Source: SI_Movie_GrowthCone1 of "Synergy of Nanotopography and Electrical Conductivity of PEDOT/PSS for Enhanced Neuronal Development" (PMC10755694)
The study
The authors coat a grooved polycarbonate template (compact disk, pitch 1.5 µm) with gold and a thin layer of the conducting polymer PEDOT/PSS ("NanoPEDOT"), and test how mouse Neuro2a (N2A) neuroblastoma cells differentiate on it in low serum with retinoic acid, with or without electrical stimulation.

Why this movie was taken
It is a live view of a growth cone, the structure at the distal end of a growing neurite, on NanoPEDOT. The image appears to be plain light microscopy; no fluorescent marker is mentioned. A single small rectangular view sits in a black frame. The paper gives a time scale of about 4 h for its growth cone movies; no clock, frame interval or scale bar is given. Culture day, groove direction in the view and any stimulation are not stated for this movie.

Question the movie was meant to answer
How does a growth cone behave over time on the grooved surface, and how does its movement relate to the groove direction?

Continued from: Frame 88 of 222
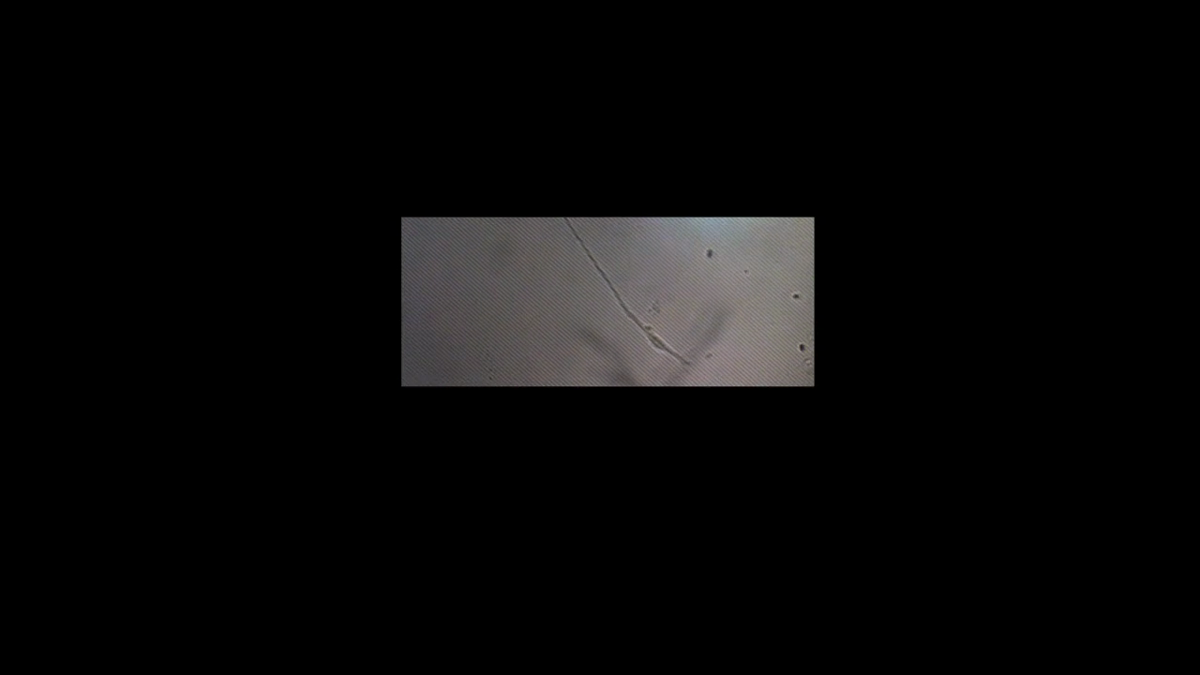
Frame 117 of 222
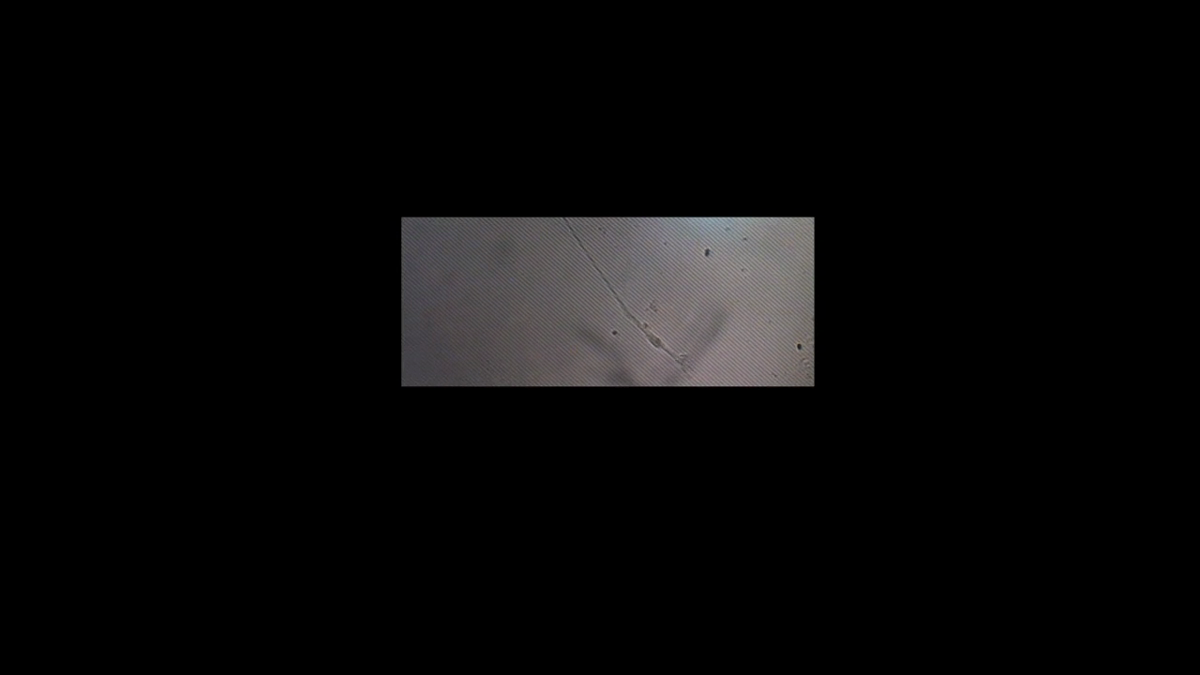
The end of the leading process is opening into a small, active growth cone, while the swelling behind it keeps its place relative to specks on the surface. The slightly blunt end in my last note was a real start: it forks and gathers into a compact dark knob, with a faint arm running ahead of it off the groove direction. The knob is then carried back about 4 µm along the neurite while the faint arm keeps its reach. By the end it has loosened into several short, irregular protrusions on both sides of the strand. Probably actin assembly and membrane addition are widening the tip, while rearward flow sweeps gathered material back because grip is still too weak or unevenly distributed for sustained advance.

This favours the tip as the working growth cone, so my earlier habit of calling the swelling the cone was probably wrong; it may be a trailing varicosity or an older central region. Neurites of PC12 cells commonly end in a small, non-spread cone, with varicosities close behind in one type of ending (PMC3735603). The swelling shortens and rounds, perhaps as material redistributes or tension eases. The shaft looks thinner, but a focus change could explain that.

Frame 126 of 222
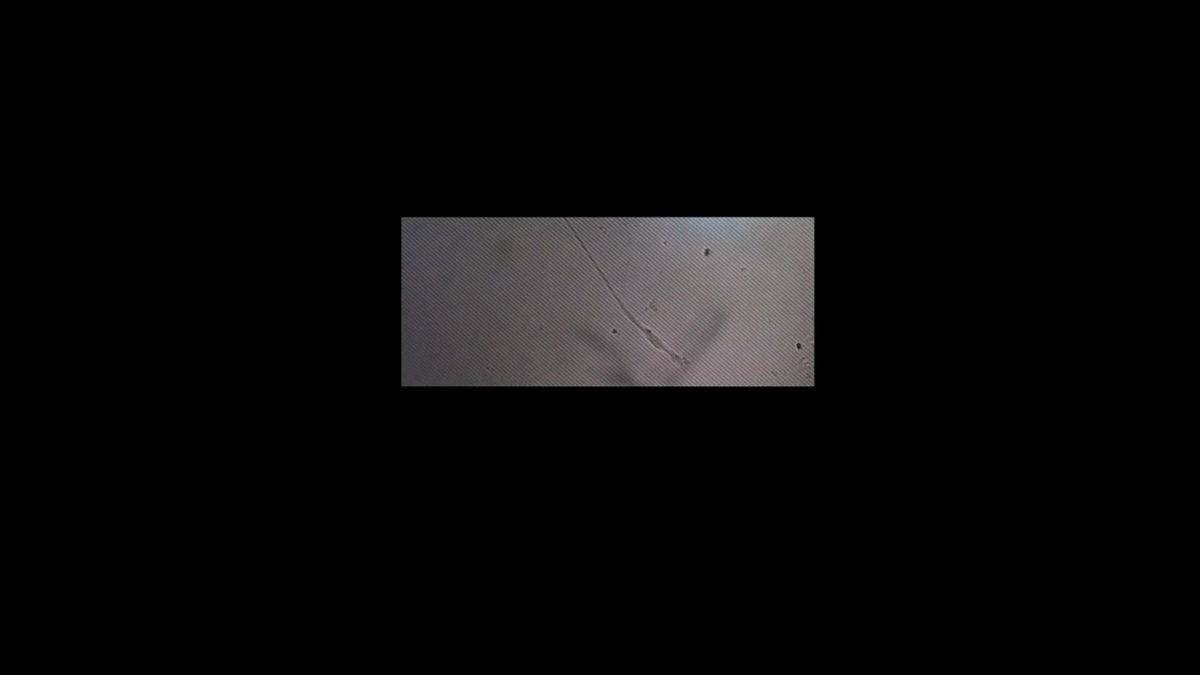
The working growth cone at the strand's tip keeps remodelling without advancing, and its protrusions are being drawn back toward the groove direction. The loose cluster first gathers into a compact knob, then splays into short arms. By the end it has become a few small clumps strung along the strand, with less material projecting across the ridges. Relative to the fixed specks, its reach hardly changes. Probably actin-driven arms that crossed the ridges held poorly and were pulled in, while those along a groove gripped better. The clumps could be folded membrane or varicosities, though focus limits that reading.

The swelling stays in place but lengthens back into a spindle, so its earlier rounding was reversible, consistent with fluctuating tension or redistribution of contents. The refractile body beside the shaft junction moves in gradually until it merges with the swelling's outline. That fits a body attached to the neurite, perhaps a membrane bleb or adherent debris being drawn in, although uptake cannot be shown. The shaft keeps its course.

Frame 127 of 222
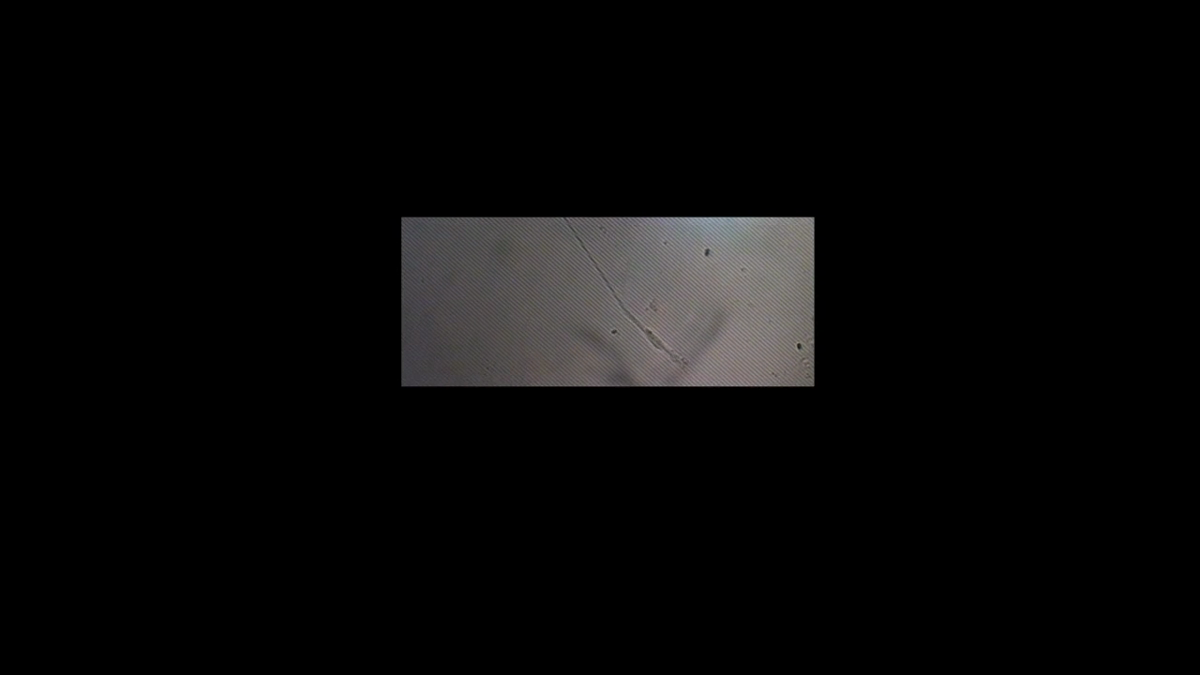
The neurite and its growth cone do not visibly change over this single step. The working cone at the strand's tip still ends in small clumps lying mostly along the grooves, at the same distance from the fixed specks, with no convincing new arm across the ridges. The swelling remains a spindle on the same grooves, with the dark body still within its outline at the shaft end, so that merger has at least persisted. Slight differences in the fine texture of the tip and swelling are no larger than the shift in focus and lighting.

This is a genuinely new image, so the cone paused briefly, or changed too little to resolve. It need not be the usual pace: at frame 64 the tip was rearranged within one such step. Actin may still be turning over rapidly inside, since assembly matched by rearward flow would leave the outline unchanged, but unlabelled images cannot show it.

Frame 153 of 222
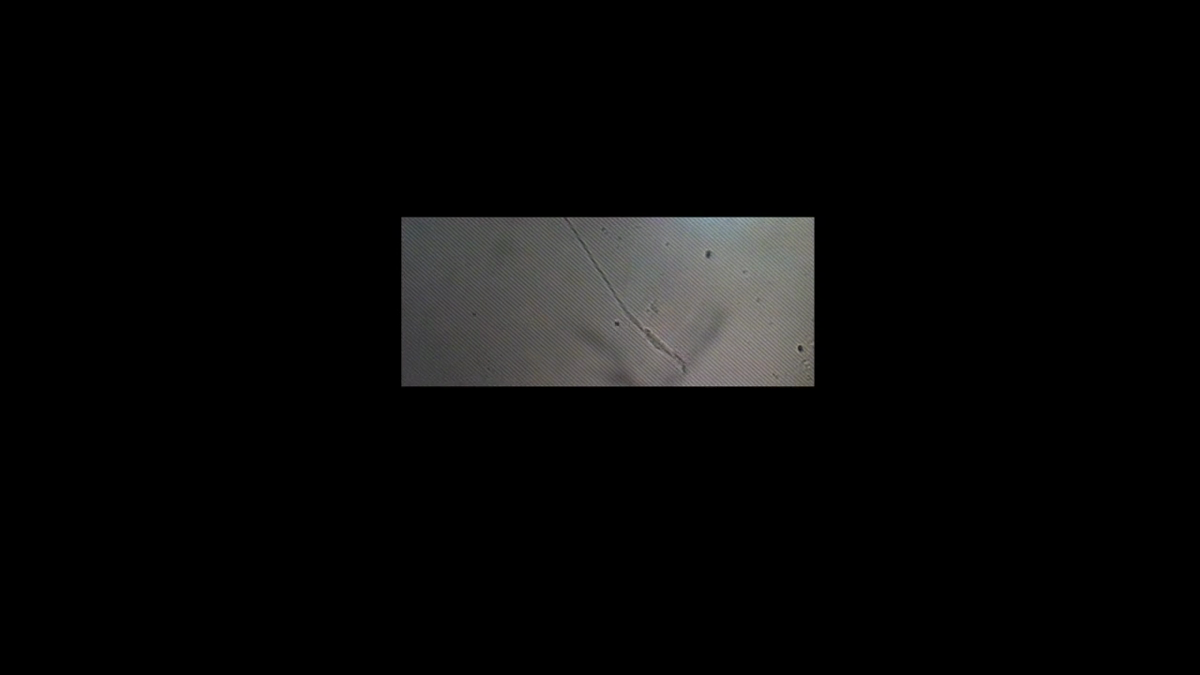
The growth cone is swapping its loose clumps for one dominant arm that turns off the groove direction, and this probe holds better than most before it. The arm emerges early as a dark, pointed process reaching about 2 µm past the old end. The cone then forks, gathers into a knob at the bend, and finishes as a hook angled at roughly 35–40° to the ridges. Measured against the fixed specks, the small gain in reach comes early and does not grow. Probably actin assembly pushed the arm out and adhesion then held it against rearward flow, without enough traction to pull the neurite forward.

Behind it, the strand from swelling to tip becomes smoother and more continuous, perhaps as microtubules or membrane move forward, though focus contributes. The swelling stays a spindle on the same grooves. The dark body remains a separate bump at its shaft end and slides back toward the shaft by about 2 µm, so it has not been taken in. My previous idea that off-groove arms grip poorly now looks too general: the ridges bias the cone but do not confine it.

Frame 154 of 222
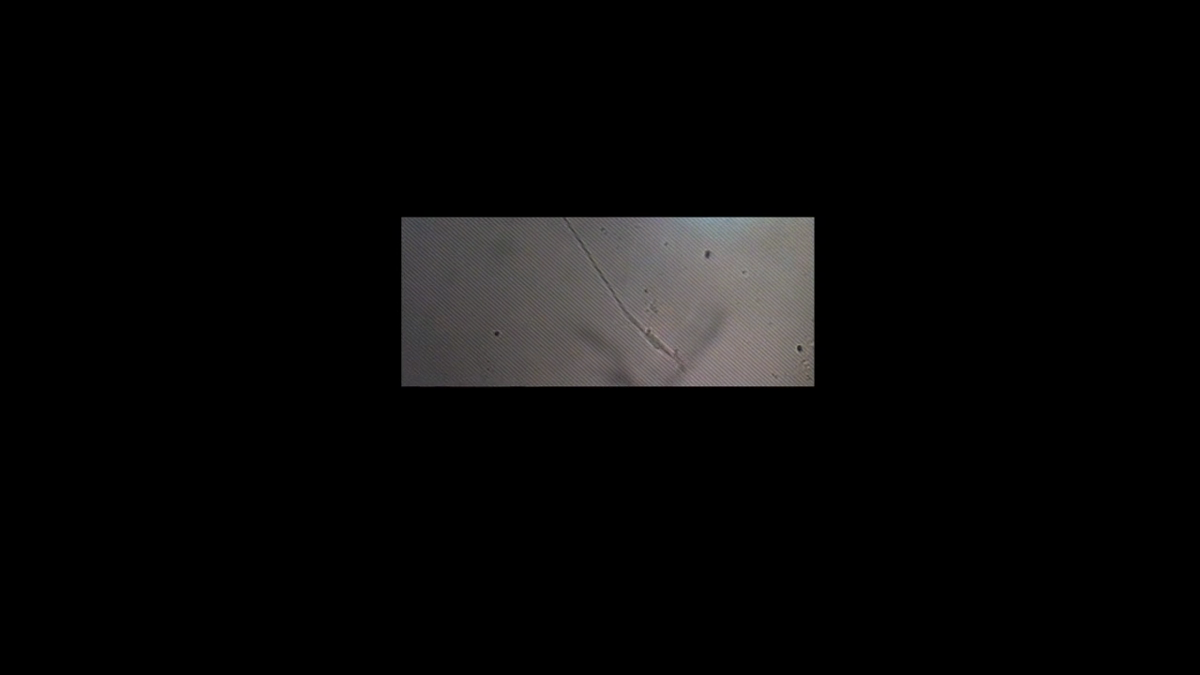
The growth cone has given up its steep hook and put a short arm out on the opposite side of the strand, about 8–9 µm behind the tip, so it is sampling ridges on both flanks without advancing. The old hook has become a fainter, less sharply bent end. Measured against the fixed specks, its reach is unchanged or very slightly shorter. Probably the hook's adhesions let go and rearward flow drew it in, while actin assembled a new filopodium where the strand meets the cone. This tempers my last note, because the hook's grip was no more lasting than that of earlier probes.

The swelling keeps its place, and the refractile body at its shaft end stands out more sharply, which agrees with a body lying on the surface, although focus may contribute.

Several loose particles relocate in this same step, which suggests a longer gap or disturbed medium, so the switch may have been less sudden than it looks.

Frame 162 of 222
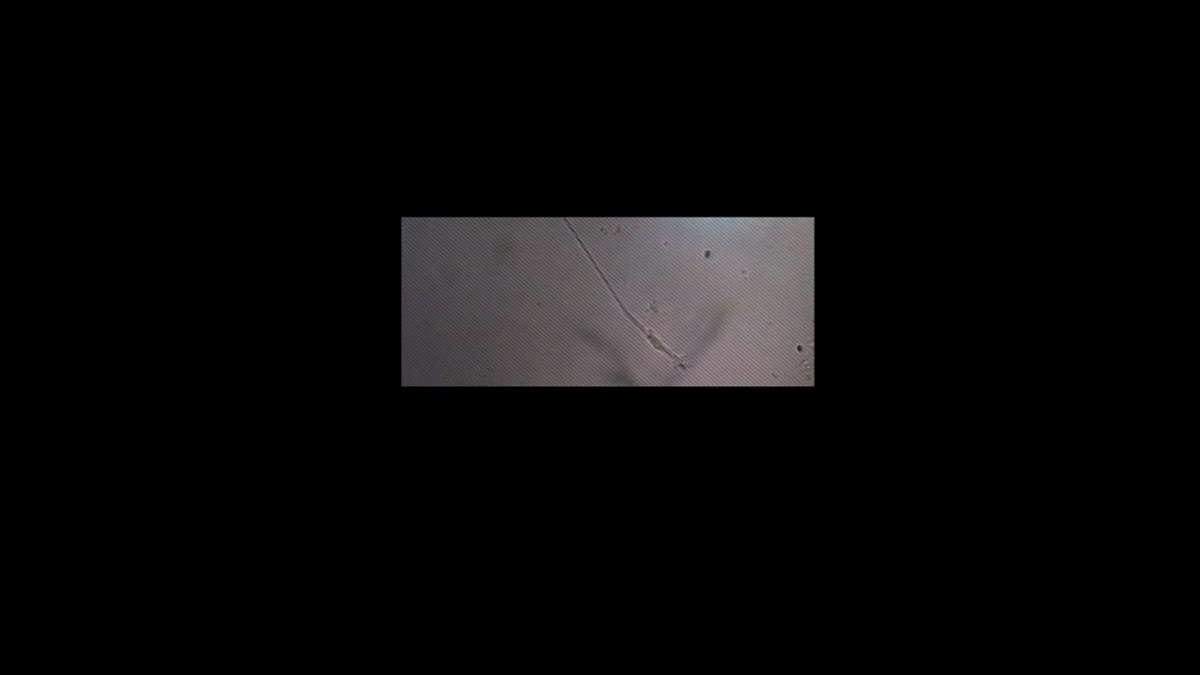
The working growth cone pulls in the arm it had put out on the strand's opposite flank and gathers into compact clumps, again without advancing. The side arm and hook first give way to two dark knobs, one where the arm had stood and one at the end. The first then disappears, leaving an irregular dark clump at the end with short projections on its flanks. Measured against the fixed specks, reach is unchanged. Probably the arm's adhesions failed and rearward flow folded its membrane into the first knob, which then flattened or merged with the strand or tip, although passing debris could also look like a knob.

The swelling stays a spindle in place, and its refractile body becomes less distinct again.

The tip changes in the same jumps as drifting particles and looks static between them, because each exposure is held for three movie frames. This interval therefore holds only a few separate moments, and the cone was largely rearranged between each and the next.

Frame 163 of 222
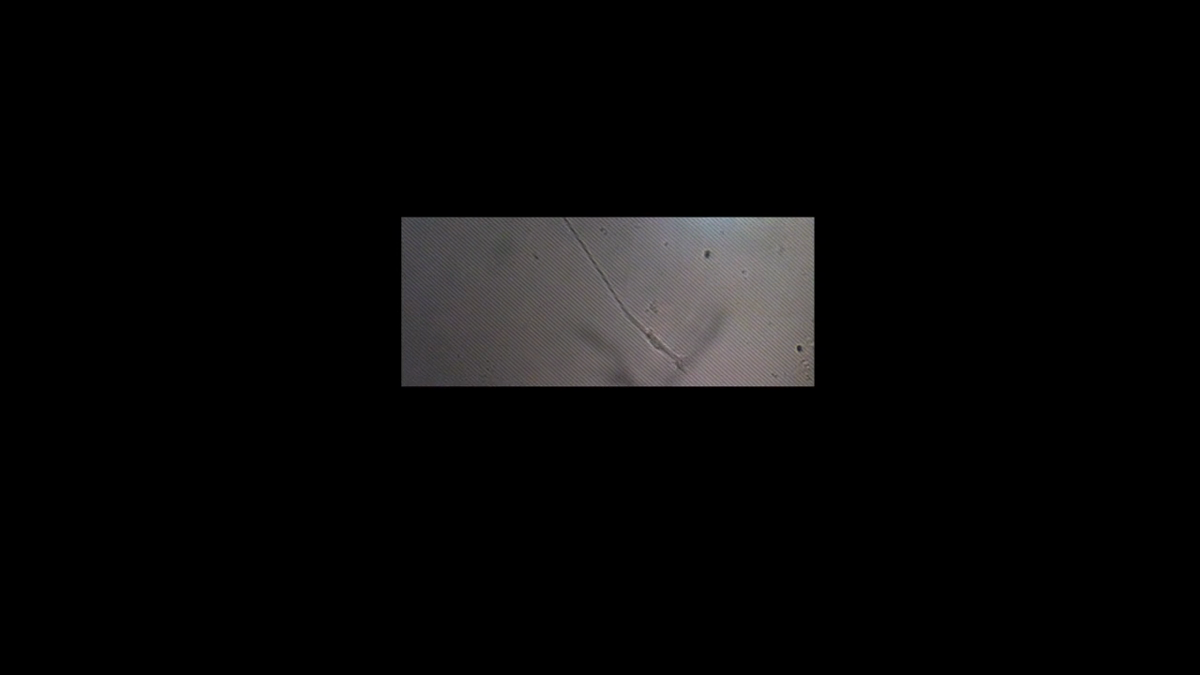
The working growth cone unpacks its compact clump into a small fork, so material gathered at the tip is being redeployed as protrusions rather than lost. The dark knob is replaced by a tapered process that continues forward, somewhat more steeply than the grooves, while a short, fainter arm stands out across the ridges on the opposite flank. Measured against the fixed specks, reach is essentially unchanged. Probably actin assembly at the tip is again pushing out filopodia on both sides, perhaps spreading membrane folded into the clump, but neither arm has yet pulled the neurite forward. Compaction therefore looks like one phase of a repeating cycle of probing, not the start of collapse.

The swelling and the shaft keep their places and shapes, so the remodelling is confined to the tip. Loose particles relocate in the same step, so this is a newly captured moment, and how quickly the fork formed cannot be judged.

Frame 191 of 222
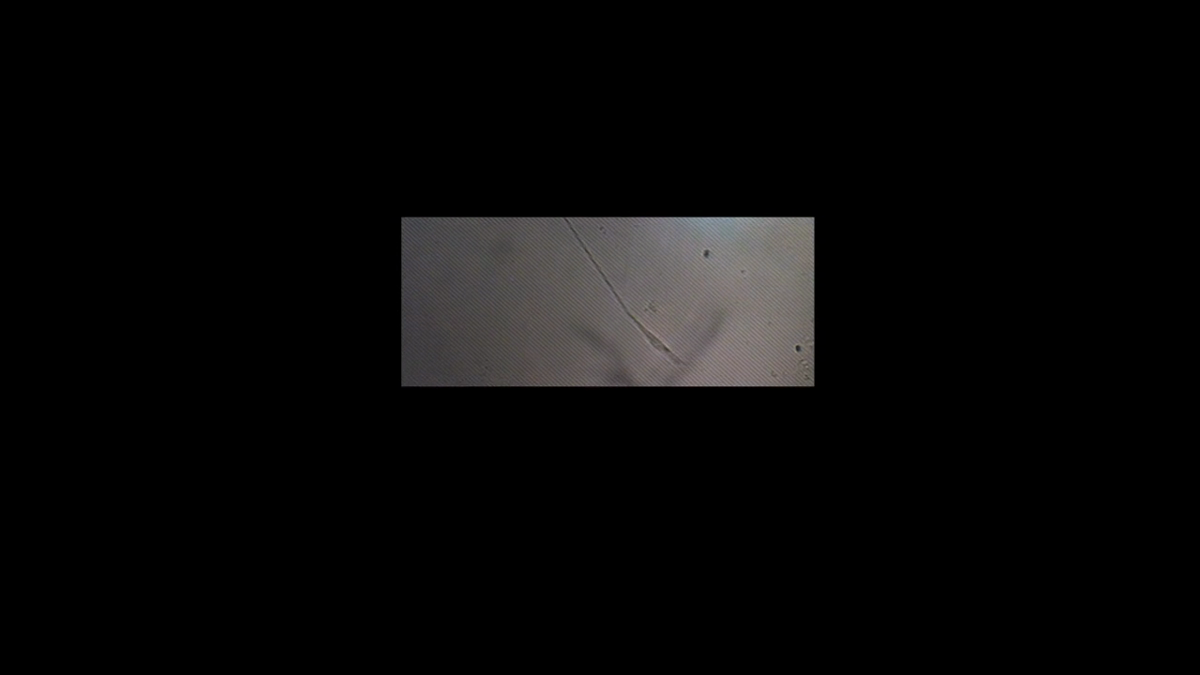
The growth cone packs up its fork and streamlines again, and the material it gathers is carried back to the swelling, which fills out into a longer, smoother spindle. The two arms first gather into a dark knob with a short tail still pointing ahead, more steeply than the grooves. The knob then travels back along the strand, smearing into a thick, tapered segment, and ends as a dark streak on the tip side of the swelling about 8 µm behind where it started. The end itself thins to a faint process close to the groove direction. Measured against the fixed specks it draws back only a few micrometres at most, and softer focus could account for some of that.

Probably the arms lost their grip and rearward flow folded them in, then took membrane and cytoplasm back along the neurite. This fits a swelling that exchanges contents with the cone, as a varicosity or older central region would.

Meanwhile the body at the swelling's shaft end moves the opposite way, a few micrometres tipward along the swelling, before it becomes indistinct. The shaft shifts sideways by about half a groove but keeps its bend, so it is probably held near the bend while tension elsewhere changes.

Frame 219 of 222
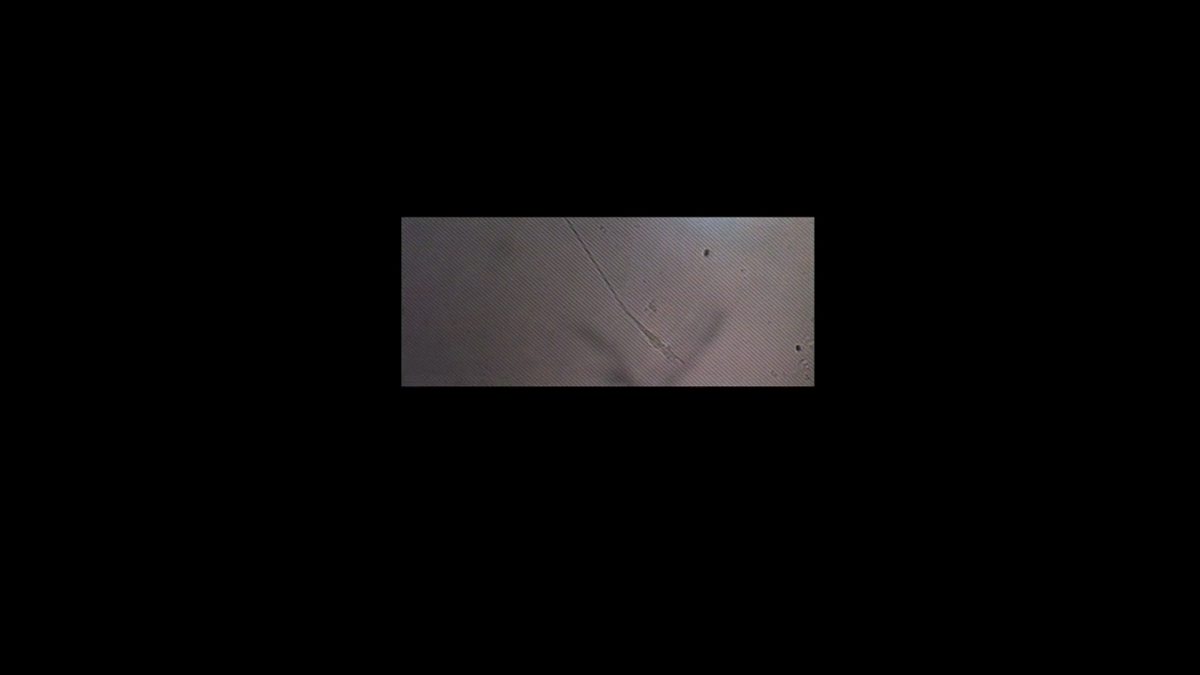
The swelling and the tip are now acting as one long, ragged growth cone: material fills the thin strand between them, and protrusions arise from the swelling's front as well as from the end. A small projection first appears where the swelling meets the strand, then the strand thickens until the two join with a blunt, lumpy outline. A short arm later angles off the groove direction from the swelling's front and is gone by the end, when a fine point leads roughly along the grooves.

Measured against the fixed specks, the end draws back slightly midway and then regains its reach, so there is again no net advance. Probably membrane and cytoplasm moved forward into the strand while actin-driven arms formed and failed along both flanks.

This weakens my trailing-varicosity reading; the swelling is more likely the growth cone's central region. The shaft keeps its course. The branched object that passes ahead of the tip is drifting debris, not an outgrowth.

